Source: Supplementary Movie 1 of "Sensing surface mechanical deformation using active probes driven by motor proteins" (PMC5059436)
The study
The authors use microtubules driven by surface-bound kinesin motors as moving probes on a soft, stretchable sheet of PDMS (a silicone elastomer), and ask how the probes respond when the sheet is stretched or compressed. This is a purified-protein assay with no cells: tubulin from pig brain, paclitaxel-stabilised microtubules, and GFP-fused human kinesin-1 held on the PDMS by anti-GFP antibody, with ATP as fuel.

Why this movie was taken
It compares two ways of handling oxygen in the assay. Left panel, "Conventional method": a conventional scavenger system. Right panel, "Inert atmosphere": a closed chamber flushed with humid nitrogen gas. The bright filaments are rhodamine-labelled microtubules, seen by epifluorescence and shown in grey; the kinesin is not shown. No stretching is mentioned for this movie. The printed clock runs from 0 to 270 s; the frame interval is not stated. Scale bar 25 µm.

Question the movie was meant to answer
How do the appearance and movement of the microtubules on PDMS compare over time between the two conditions?

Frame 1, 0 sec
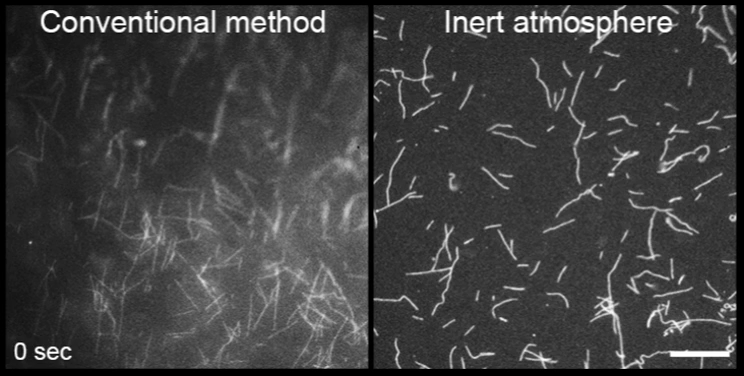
Microtubules, stiff hollow polymers of tubulin held together by paclitaxel, lie here on a bed of kinesin-1 tethered to PDMS by antibody. With its tail end fixed, each kinesin spends ATP stepping toward a microtubule's plus end, so the filament is pushed along with its minus end leading. In such assays, excited rhodamine and oxygen generate reactive species that bleach the dye, break microtubules and damage motors. PDMS lets oxygen through readily, so a dissolved scavenger probably faces constant resupply, whereas nitrogen removes oxygen at its source. The movie tests which approach keeps the filaments intact and moving.

Under nitrogen, microtubules are already distinct and well spread, from a few micrometres to over 20 µm long, though the longest may be several overlapping. Some are bent or looped, as happens when motors drive a filament whose front is caught or deflected, but one frame cannot prove gliding. With the scavenger, microtubules are still present as long filaments, crisp in one region but blurred and hazy elsewhere. That blur probably means part of the surface is out of focus or filaments are not held flat, so the weaker contrast is not yet evidence of oxidative damage.

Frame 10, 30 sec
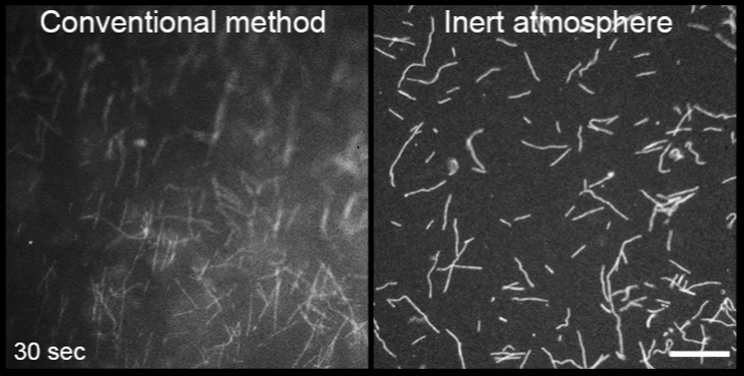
Under nitrogen, the kinesins are driving the microtubules across the PDMS. A straight, isolated filament in the middle of the field keeps its length while advancing about 13 µm along its own axis, at a steady pace near 0.4 µm/s. Diffusion would not give such persistent lengthwise travel, so ATP-driven stepping is now well supported. A long filament lower down pushes its bent front forward in the same way, and the crowded star beside it opens as its members glide apart, so those filaments were mostly crossing rather than stuck together. A few stay coiled in place, probably pushed from behind while the front is pinned, but a small ring at the field's edge opens into a hook by 30 s, so a coil can release. The filaments keep their brightness and show no obvious fragmentation.

With the scavenger, most microtubules hold their positions and fade by roughly a tenth. Some change much faster than that: at one crossing in the sharp region, an arm is lost by about 20 s and the thick strand below it thins and blurs, while straight neighbours barely dim. Uniform bleaching cannot do this, so those microtubules are breaking or peeling off the surface. The lack of gliding could mean motors already damaged, too sparse or poorly attached, so oxygen is not yet proven to be the cause.

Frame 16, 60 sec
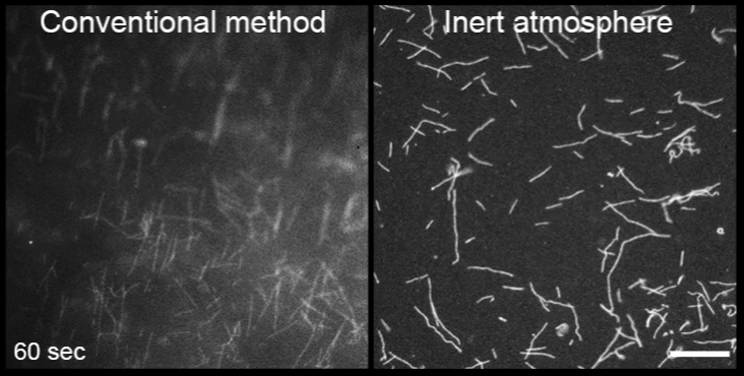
Under nitrogen, kinesin-driven gliding continues at an unchanged pace: the long bent microtubule advances about 11-12 µm (near 0.4 µm/s), and its rear follows the same bends. Many motors evidently hold it along its length, so its leading tip sets the route. Another long filament glides free of the crowded star at its original length, so that crowding was no permanent bond. A newly landed filament, first blurred at one end where it was not held flat, comes into focus and starts gliding, which suggests nearby motors captured it. The hook at the field's edge straightens into a glider about 10 µm long at 40 s, then curls up again into a ring about 3 µm across and stops advancing. Its front probably caught while motors behind kept pushing, but coiling twice also hints that this filament is damaged or naturally curved. Brightness holds.

With the scavenger, most microtubules remain in place and have lost about a quarter of their contrast since the start. Selected stretches vanish outright: a gap opens in one long curved strand at about 40 s, leaving pieces on either side, and the thinned diagonal strand at the crossing is nearly gone by 60 s. Neighbours persist, so fragmentation or local detachment is now acting alongside the general bleaching.

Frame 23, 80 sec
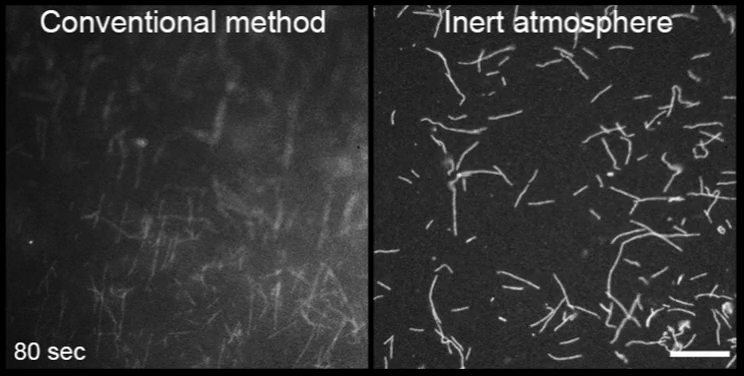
Under nitrogen, the kinesins keep driving microtubules, and their loops prove reversible. In the tangle at the upper right, a compact, blurred coil opens into a ring and then into a bent filament, presumably because its caught front slips free and motors pull it back onto the surface. The roughly 3 µm ring stays put. New tangles form in the crowded lower right, while a thick strand thins as its members glide apart. Across the field, an upright microtubule about 30 µm long runs front-first into a hub of crossing filaments beside a small blurred coil, and its front begins to turn sideways.

The long bent microtubule advances about 12-13 µm with its rear still following its bends. The clock reads 80, 70, then 80 s here, and the filaments make three ordinary steps of about 4 µm rather than two, so a time step is probably missing from the labels and the motors have not sped up. Nitrogen-side brightness holds.

With the scavenger, filaments still do not glide and continue to dim, but a straight, isolated one now visibly breaks: its middle disappears and two pieces remain in line, both still in focus. That is loss of polymer, not just of dye. Photodamage is a likely cause, though stalled motors straining a stuck filament could also snap it.

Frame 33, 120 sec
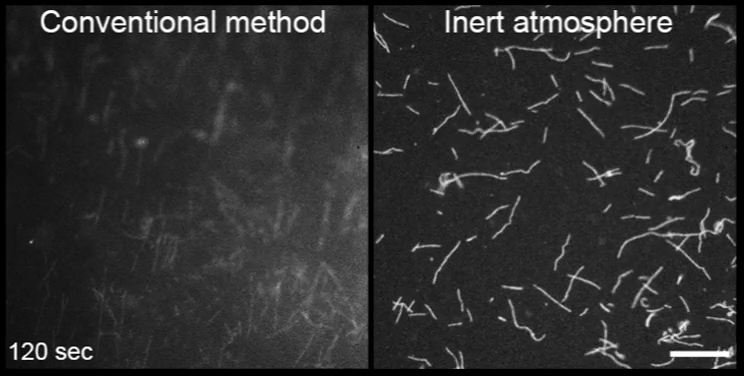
Under nitrogen, the kinesins keep their normal pace: the rear of the long bent microtubule advances about 16 µm in 40 s, or 0.4 µm/s. Its front runs into the stationary ring at about 100 s, and the two merge into a brighter tangle while its rear keeps advancing. Motors along the shaft evidently keep pushing, so extra length probably winds into the tangle or slips past it.

Across the field, the kinesins thread the upright microtubule through the hub. Its downward arm shortens while its front runs out sideways at the same pace, so the two arms are one filament of about 30 µm taking a sharp turn. By 120 s nearly all of its rear has been drawn in beside the small coil, making a compact knot. Other filaments that lay ahead of it separate and move off, so even a crowded hub lets gliders through. Nitrogen-side brightness still holds.

With the scavenger, filaments remain in place but have lost about half of their contrast. The two pieces of the broken straight filament shorten and shift out of line, and some crossing strands in the middle disappear while neighbours persist. Bleaching dims everything, but this uneven loss shows that breakage or detachment is also removing polymer.

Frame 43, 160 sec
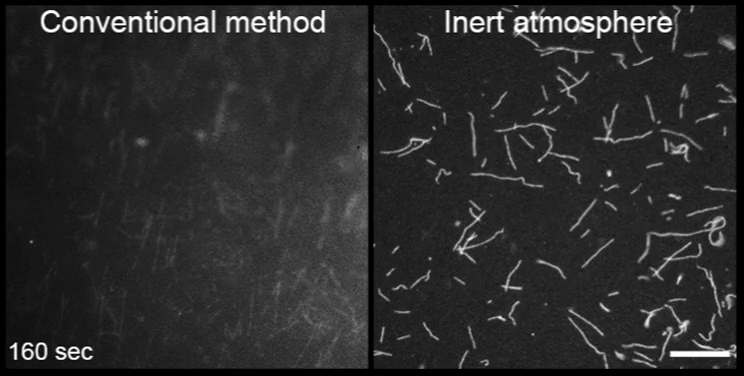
Under nitrogen, the kinesins finish pulling the long threaded microtubule out of the hub. It glides on front-first at about 15 µm in 40 s (near 0.4 µm/s, unchanged), and its rear slips free by about 150 s with its length still about 30 µm. It has therefore passed a sharp turn intact. The small blurred coil left at the hub then opens into a short, wavy filament in focus, probably because surface motors recapture it. So the knot was only a temporary entanglement of a passing filament with a coiled one.

Crowding also builds elsewhere: several filaments below that site glide together into a fan meeting at one bright point, probably because their fronts cross or catch there. The tangle that trapped the long bent filament grows into stacked loops, one end of them blurred and probably lifted off the surface, favouring the idea that motors wind extra length into it. Filament brightness holds nearly steady.

With the scavenger, filaments still do not glide and fade further, to less than half of their starting contrast. Short in-focus remnants mark where longer strands lay, so bleaching and fragmentation probably contribute together, and the fading now makes new breaks hard to recognise.

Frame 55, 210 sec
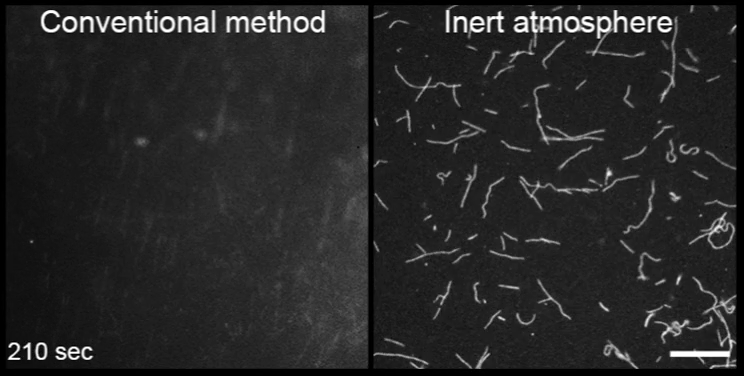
Under nitrogen, the kinesins still drive gliding at full pace: an isolated, nearly upright microtubule keeps its length of about 18 µm while its rear advances about 21 µm in 50 s (roughly 0.4 µm/s), so neither ATP nor motor activity has visibly run down. Crossings still need not become bonds, since a shorter filament descends onto a long wavy one and slides over it while both keep moving. The fan disperses too: its members run on past the point where they met, so their fronts were crossing, not blocked.

The large tangle opens into a ring about 10 µm across as less of the long bent microtubule remains outside, consistent with motors still winding it in. A second microtubule, about 19 µm long, glides into the same tangle from about 180 s, so two tails lead into it. By 210 s a tip pokes out on the far side, probably the second filament's front passing straight through.

With the scavenger, the fine crossing filaments become almost undetectable, at about a quarter of their starting contrast, while wider blurred filaments and two diffuse spots remain in place. Bleaching dominates what can be seen, and the faint signal can no longer separate it from further breakage or detachment.

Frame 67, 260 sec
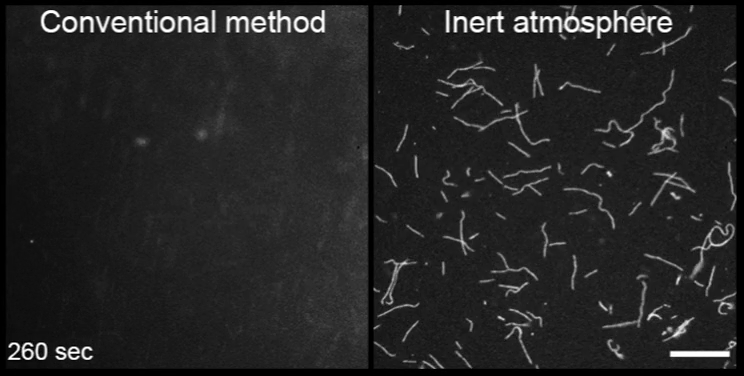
Under nitrogen, the kinesins now separate the large tangle. The long bent microtubule's last outside length is drawn in by about 220 s. The second microtubule glides straight out on the far side, its rear clear of the loop by 250 s, so only one of the two was really trapped. Meanwhile another strand emerges downward by 220-230 s and lengthens at about the normal gliding pace, leaving a thinner, more open loop. Its tip is sharp at first, then broad and blurred from 250 s, as if it has lifted off the motors. It is probably the long filament's own front slipping free, so winding has given way to release. The opposite happens nearby, where curled filaments meet and build a denser tangle.

Gliding itself is undiminished: a long filament's rear advances about 21 µm in 50 s, still near 0.4 µm/s. A short rod beside the former fan stays fixed while filaments glide past it, so a few microtubule pieces or aggregates are stuck even here. Filament brightness holds over this interval.

With the scavenger, almost no fine filaments remain detectable. Only faint blurred traces and the two diffuse spots persist, without gliding, consistent with near-complete bleaching of whatever polymer is still attached.

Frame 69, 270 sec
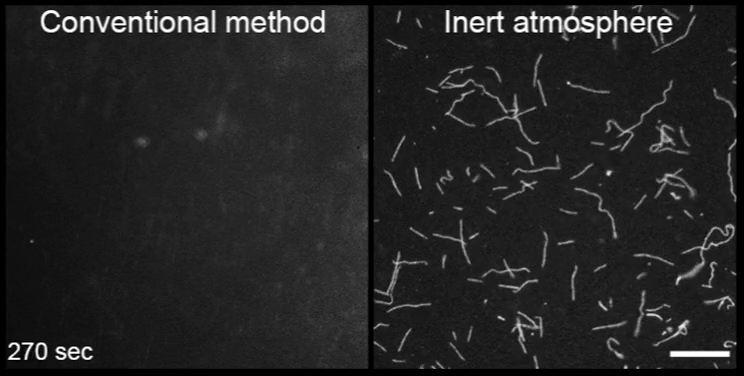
Under nitrogen, the kinesins are still working at the end of the movie: the long upright filament in the lower field and the wavy one above it each advance about 4 µm in 10 s, near 0.4 µm/s as at the start. Two T-shaped crossings separate as their members glide on at unchanged length, so those contacts were passing encounters. The strand released from the large tangle now has a sharp, focused tip beyond a blurred stretch, probably because surface motors have recaptured its end while the part behind arches off the PDMS. The dense tangle nearby rearranges around a small loop but has not come apart.

With the scavenger, only the two diffuse spots and faint traces remain. Overall, nitrogen preserved both gliding and nearly all the filament signal, which fell by only about 15%, whereas the scavenger side lost more than 80% and some of its microtubules broke up along the way. Oxygen-driven photodamage would explain both bleaching and breakage, but because those filaments showed no clear gliding from early on, the movie cannot show whether oxygen damaged their motors.

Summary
Surface-bound kinesin-1 motors spend ATP stepping toward microtubule plus ends, which drives the filaments along the PDMS minus end first. Under nitrogen, motors moved microtubules lengthwise at about 0.4 µm/s throughout; an apparent rise near 80 s comes from disordered clock labels that probably miss one 10 s step. Tracked filaments kept their length, and their rears retraced the bends of their fronts, as expected when many motors hold a shaft. Filament signal fell by only about 15%. Most crossings came apart. A 30 µm microtubule threaded through a crowded hub, turned sharply and left intact by 150 s. The long bent microtubule ran into a ring near 100 s and was drawn into a growing tangle until about 220 s, while a second filament passed through that tangle between about 180 and 250 s. A strand emerged from 220-230 s, probably as the trapped front slipped free.

With the scavenger, microtubules largely held their positions without clear gliding. They faded from the first images and lost more than 80% of their contrast by 270 s. In the first 100 s some also lost arms, opened gaps or broke into short pieces while neighbours persisted.

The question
The movie answers the appearance comparison clearly. Under nitrogen, microtubules stay distinct and nearly as bright from 0 to 270 s, whereas with the scavenger they lose a quarter of their contrast by 60 s, half by 120 s and nearly all by the end, with visible fragmentation. It answers the movement comparison only partly. Nitrogen-side filaments glide at a steady pace, while scavenger-side filaments keep their places until most are too faint to follow. Oxygen-driven photodamage fits the fading and breakage, but illumination dose could contribute, and the background haze roughly halves on both sides. With one field per condition, the cause of the stalled motion remains unresolved.

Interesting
First, scavenger-side microtubules fail to glide while still visible, so lost motility is not simply lost signal, and some of them break. Photodamage is one explanation. Another is stalled motors straining stuck filaments: in another kinesin-1 assay, pinned microtubules broke far more often than smoothly gliding ones (PMC9719553). I am fairly sure of the immobility and breakage, unsure of the cause. Exchanging the chamber gas, varying light dose and removing ATP would help separate these.

Second, a nitrogen-side ring at the field's edge opens by 30 s, straightens into a glider about 10 µm long at 40 s, and curls into a stationary 3 µm ring by 60 s. Coiling twice suggests a lattice defect or built-in curvature as well as a caught front. The sequence is clear, the mechanism a guess. Varying motor density and marking microtubule ends would test it.

Third, tangles trap some filaments while letting others pass, and release filaments of unchanged length where I could follow them. This suggests transient snagging rather than permanent bonding, with moderate confidence. Mixing microtubules of two labels, imaging kinesin-GFP and measuring height above the PDMS would show what catches and frees them.

